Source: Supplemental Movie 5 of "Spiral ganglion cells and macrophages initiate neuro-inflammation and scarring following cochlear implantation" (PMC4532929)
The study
The authors mimic cochlear implant insertion by pushing a fishing-line filament into the cochlea, in neonatal rat tissue in culture and in adult mice, and examine inflammation and wound healing.

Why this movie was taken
It is the injured-plus-dexamethasone condition of a three-way comparison (undamaged, injured, injured with dexamethasone, a synthetic steroid, 20 µg/ml). Explants of organ of Corti with lateral wall from 3-4 day old rat pups share the dish with monocyte-enriched rat spleen leukocytes labelled with QTracker 655. Single panel, Zeiss LSM 700, 20x lens. TrackMate overlay: magenta circles mark detected cells; line colour gives each cell's velocity, dark blue slow to red fast (3.2 µm/s). The paper does not say which dark tissue is which. Images were taken every 15 s for 20 min, but the file has 41 frames, so its frame interval is unsure. Scale bar 100 µm according to the caption.

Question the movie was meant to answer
How do leukocytes move near, and interact with, injured cochlear tissue when dexamethasone is present?

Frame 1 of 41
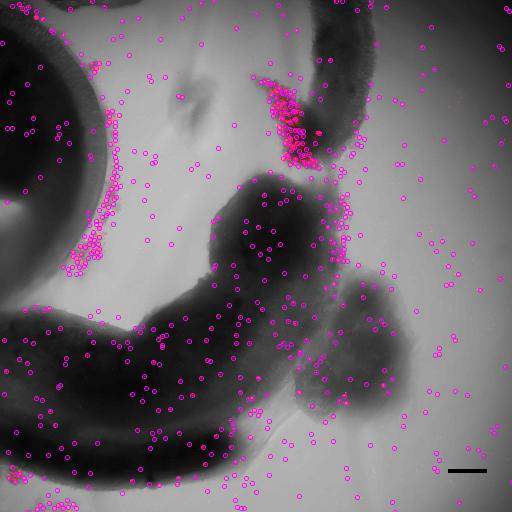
This dish holds two partners: pieces of neonatal rat cochlea (organ of Corti with lateral wall), injured by a filament as an electrode would injure them, and monocyte-enriched spleen leukocytes carrying QTracker 655. In other injured tissues, dying cells leak signals such as ATP, and resident cells release chemokines such as CCL2. Monocytes sense these, polarise, crawl in and adhere, then clear debris and influence scarring. Dexamethasone acts through the glucocorticoid receptor; in cultured monocytic cells it lowers CCL2 production and migration [PMC5728574], so it could weaken both the call from the tissue and the leukocytes' response. The movie asks how the leukocytes move and interact with the tissue under that restraint.

At the start, the leukocytes are unevenly distributed. They are packed beside the end of one elongated explant, line part of the margin of a large rounded piece, and form a thinner band along the outer edge of the lower explant's lobe, while others lie scattered in the medium. The untracked recording of this dish shows all three groups already in place ten minutes earlier. Steroid has therefore not left the tissue edges free of cells, although settling or trapping there could give the same pattern as recruitment. Detections over the thick, opaque tissue may be cells above, below or inside it, or false spots. No tracks exist yet, so motility is unknown. Monocytes patrolling vessel walls crawl at roughly 9 to 36 µm/min [PMC5742122]; sustained speeds near 3 µm/s would far exceed that and suggest drift or tracking errors.

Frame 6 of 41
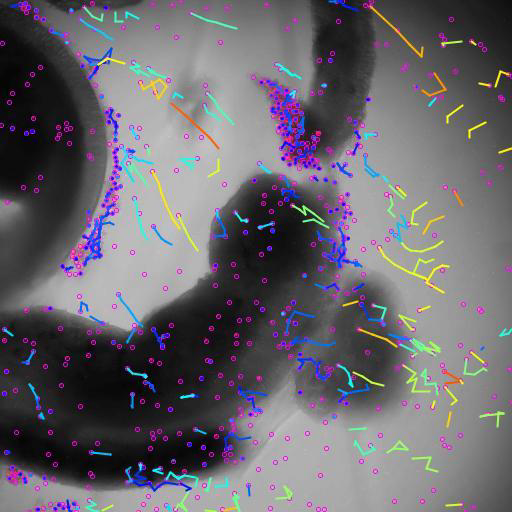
The leukocytes now separate into two behaviours. Those packed against the explant end and along the rounded piece's margin stay put, held by adhesion to tissue or to one another, or simply caught. The individual bright cells inside each group keep their places from image to image, so the short, slow tangles drawn there are mostly identities swapped between crowded neighbours, with no sign that the cells are crawling or jostling.

Cells in the open medium travel much farther. Several of the longest paths, both in the gap between explants and on the outer side, run in roughly the same direction, even where this leads past the tissue. Images are 15 s apart, so free cells on the outer side move at about 3 to 4 µm/s and those in the gap at about 1 µm/s, well above the 9 to 36 µm/min of patrolling monocytes [PMC5742122]. A shared current carrying unattached cells explains this better than chemotaxis, even where the paths approach tissue. The zigzags on the outer side are best read as wrong links: cells there travel farther between images than the tracker usually connects, so it often joins one cell to another.

Contact with tissue therefore goes with stillness, but no clear recruitment is visible yet. Nor can dexamethasone's effect be judged here without the untreated injury.

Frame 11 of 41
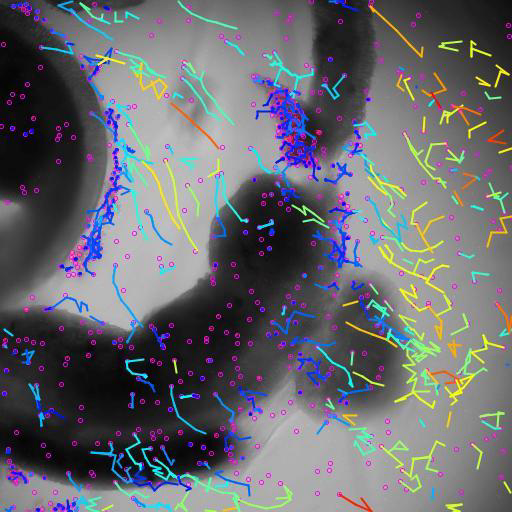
The medium still seems to be carrying the unattached leukocytes, while those at the tissue margins stay anchored. Several free cells in the gap extend smooth paths roughly parallel to one another. The cell that had already begun to leave the notch of the lower explant continues across the gap at about 1 µm/s, while others travel past the rounded piece almost parallel to its rim, so the shared heading matters more than which tissue lies ahead. Another covers about 130 µm over the opaque explant in the same general direction. It is probably passing above or below the tissue, since squeezing through cells and matrix should slow it and bend its path.

The packed clusters hold their positions, and the cells within them keep their arrangement, as expected of adhesion or trapping; the new tangles there are mostly swapped identities. One cell seems to reach the lower explant's margin, but a leukocyte was already there, so the tracker may have swapped identities again. Outside the explants, the jagged fast segments probably join different cells, since tumbling could not throw one cell tens of micrometres back and forth. Old paths persist, so their accumulation does not show rising motility. Drift could deliver cells to the tissue by chance; no chemotactic turn toward it is clear.

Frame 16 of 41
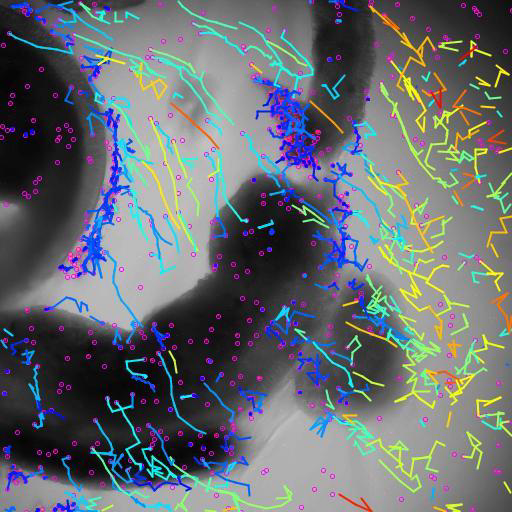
A shared current probably still sets the course of most free leukocytes, and near the rounded piece's rim one of them slows. The cell that left the lower explant's notch has crossed the gap to the lower end of that packed rim, and its speed falls by about half, to roughly 0.5 µm/s. Slower fluid at the edge, brief adhesion to the tissue or to leukocytes already there, or a tracking swap in the crowd would all explain this. The cell is faint here and the rim beside it does not visibly gain a new member, so capture is not shown.

Passing a margin does not guarantee capture either, since another cell moves over the rounded piece's upper edge and keeps going. Several more travel over the opaque lower explant toward the gap, with neighbouring paths often parallel, as expected of flow rather than separate searches for the wound.

The packed clusters stay in place without visible rearrangement. Leukocytes can therefore remain at tissue edges with dexamethasone present, though whether it weakens recruitment or adhesion requires the untreated injury for comparison.

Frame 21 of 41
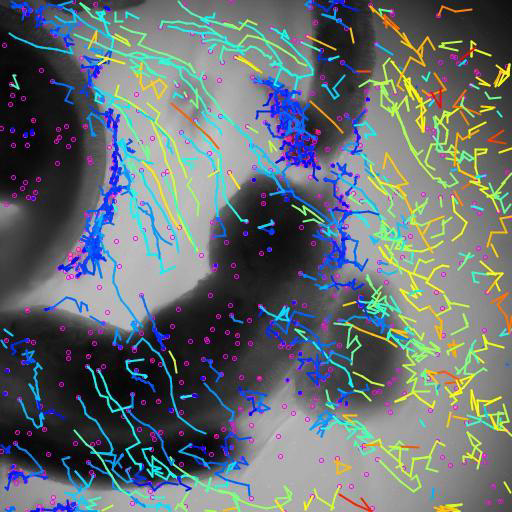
The current now carries leukocytes through the lower explant's notch one after another, past cells that stay fixed there. A track that had tangled just inside the notch appears to move out steadily into the gap, as if a cell had let go. In the untracked images of the same moments, however, the spots making up that tangle all keep their places, while a separate cell comes over the opaque tissue, passes among them and goes on. The tracker most likely handed a stationary cell's identity to a passing one, so this is no evidence of detachment. The passer's heading matches that of nearby free cells, as drift would predict.

Another leukocyte crossing the same explant reaches the notch, where its track hooks sideways onto a cell already there. This too looks like a swap, because a moving cell emerges on the far side at about the expected place. Several others continue over the opaque tissue on near-parallel paths at different speeds, as expected if cells nearer a surface ride slower fluid.

The packed clusters still hold, so contacts there outlast this interval. No attached leukocyte is clearly seen to leave, so the interval gives no sign that dexamethasone loosens adhesion.

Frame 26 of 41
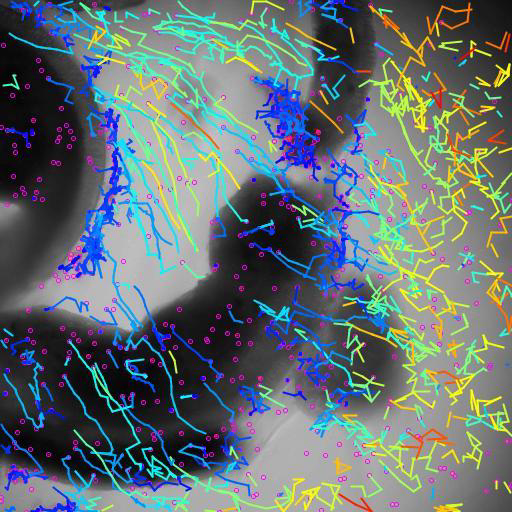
The medium still carries unattached leukocytes into the gap, and more cells leave the lower explant's outline along that route. A track starting at the edge of its lobe steps into the gap, and another leaves the notch beside the path of the earlier traveller. Over the opaque tissue, a slower cell, at roughly 0.7 µm/s, holds an almost straight course to the notch, and a new track crosses the lobe with a similar heading. Such shared directions at different speeds again favour drift at different depths over independent searching.

The cell that passed through the notch does not vanish where its track stops in the gap. A spot continues from there, first along its old course and then sideways beneath the lower tip of the rounded piece's rim; the short new track that starts nearby is probably the same cell. It moves past this tip without stopping.

The packed clusters persist. Drift could feed the rounded piece's rim, which faces the arriving cells, but the cluster beside the elongated explant seems to lie on its sheltered side. Simple interception explains that one less well; settling in slow fluid or adhesion, to tissue or to one another, is more likely.

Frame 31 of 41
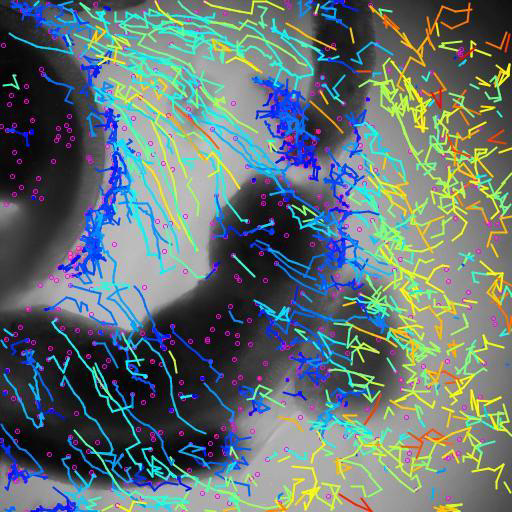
The flow that probably carries unattached leukocytes seems to bend where the explants narrow the medium to a channel. A long-tracked cell keeps crossing the opaque lower explant in steady steps and nears the margin facing the gap. Its nearly undeflected path again suggests travel above or below the tissue rather than through it.

Just beyond that margin, another leukocyte heads toward the rounded piece, then veers sideways beneath the tip of its packed rim. The cell ahead of it followed much the same sideways course and is still moving along the channel, so two cells in succession turn at about the same place. Fluid deflected around the tissue explains that repeat best, although a local attractant remains possible. Cells farther out in the gap still run nearly parallel to the rim, as a divided current would carry them.

In the upper gap, new short, jagged tracks pile up among the smooth ones; these are probably wrong links between crowded, fast cells rather than newly activated crawling. The packed clusters stay put, so local retention still coexists with traffic past the tissue in dexamethasone, with no clear sign of directed recruitment.

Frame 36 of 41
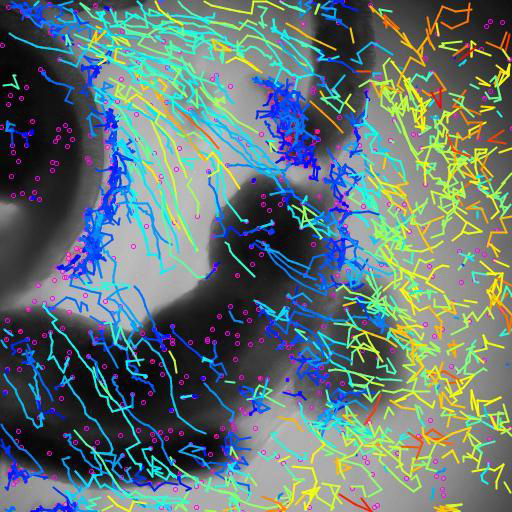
Drift probably still dominates the unattached leukocytes. The long-tracked cell crossing the lower explant has now reached the margin facing the rounded piece, and a neighbouring track lengthens behind it in a similar direction. A third cell, over the lobe, steps toward the gap and then its track stops, so I cannot say whether it was held or lost to tracking.

Many detections over the opaque tissue keep nearly the same places, most of them over the lower explant and fewer over the rounded piece, while these travellers pass. They could be leukocytes adhering to or lodged in the tissue, but fixed fluorescent specks or false spots would look the same. Along the elongated explant's outer edge, a short, slow track lengthens. This could be crawling on tissue, though it joins a spot already there, so mislinking is at least as plausible.

The packed clusters persist, and no stream of cells converges on one tissue site. Dexamethasone's contribution remains unresolved.

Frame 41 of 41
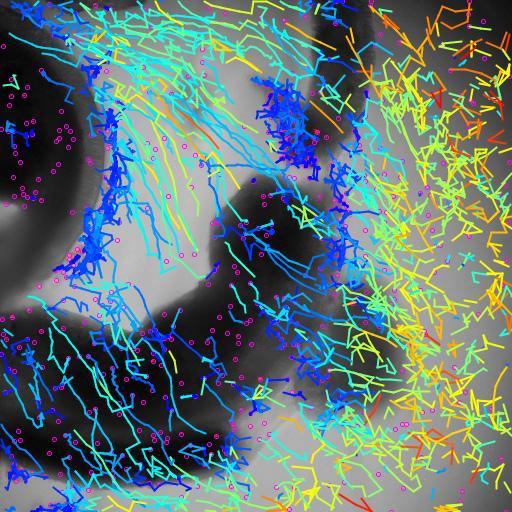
Passage past the tissue, rather than recruitment into it, remains the main fate of the moving leukocytes. The long-tracked cell crosses the lower explant's margin and goes on into the medium toward the rounded piece, so the edge did not hold it. Over the lobe, two new neighbours step toward the gap on nearly parallel paths, which is easier to explain by a common current than by two cells searching independently. In the channel, a sideways track lengthens, again probably following fluid around the tissue. One short step at the lower explant's notch departs from the shared heading, but it starts in a tangle where links are unreliable.

The packed clusters keep their places to the end, with their cells in nearly the same arrangement as ten minutes earlier. With dexamethasone present, leukocytes can therefore still stay at some edges, by adhesion or trapping, while none clearly turns toward a wound. Ten minutes is short for steroid-driven gene changes to unfold on screen, and the movie does not show how long the cells had already been exposed, so any effect must be judged against the untreated injury.

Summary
Injured tissue can release danger signals and chemokines that attract leukocytes and help them adhere. Dexamethasone can damp such signals; in cultured monocytic cells it lowers CCL2 output and migration [PMC5728574]. The movie is the second ten minutes of a 20-minute recording, one image every 15 s. Leukocytes were already packed beside the elongated explant's end, along the rounded piece's rim and along the outer edge of the lower explant's lobe at frame 1, and also ten minutes before it, so how they arrived is not shown. By frame 11 (2.5 min), those groups had not visibly rearranged, while free cells took longer paths. By frame 21 (5 min), near-parallel paths filled the gap and crossed the opaque lower explant, and cells passed through its notch among stationary ones. By frame 31 (7.5 min), two cells in succession had turned sideways in the channel, as flow bending around tissue would carry them. By frame 41 (10 min), the clusters persisted and a long-tracked cell had passed the lower explant's margin. Accumulating tracks do not show rising motility.

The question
The movie answers it partly. With dexamethasone present, leukocytes near injured cochlear tissue either stay at particular edges almost without moving (frames 1 to 41) or pass by, very probably carried by fluid. Free cells share one general heading and move at about 3 to 4 µm/s on the outer side and about 1 µm/s in the gap, against 9 to 36 µm/min for patrolling monocytes [PMC5742122]. The slow tangles inside clusters are mostly swapped identities, and the one apparent release, at the notch (frame 21), was another cell passing through. I saw no clear turning toward a wound, no clear growth of the clusters and no demonstrable entry into tissue, although the filament's injury site is not marked. Adhesion cannot be separated from trapping. The undamaged and untreated-injury dishes also hold packed groups at tissue edges and free cells with fast tracks, so neither behaviour by itself reports injury or dexamethasone. One field of each, with different tissue geometry, cannot show whether the steroid changed recruitment.

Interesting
Leukocytes hold only some edges: the rounded piece's rim and the lobe's outer edge are lined, while much of the lower explant's margin facing the gap is sparse. Both lined edges face the oncoming cells, but the densest group lies in the lee of the elongated explant. Interception, settling, local adhesion molecules or exposed matrix could each contribute. The pattern is clear, its cause uncertain. Staining ICAM-1, VCAM-1 and fibronectin, blocking integrins and adding inert beads would test it.

Free leukocytes move fastest in the open medium and slower in the gap and over tissue, and on the outer side they outrun the tracker, whose zigzags therefore cannot measure crawling. Such flow could limit contact time and hide chemotaxis. I am confident of the shared drift, less so of its source. Co-tracked beads, a sealed still chamber and faster imaging would test this.

Many detections over the opaque tissue, mostly over the lower explant, hardly move while other cells pass. They could be infiltrated or adherent leukocytes, or fixed specks. My confidence that they are cells is low. Z-stacks, a leukocyte-free explant and CD45 staining would distinguish these.

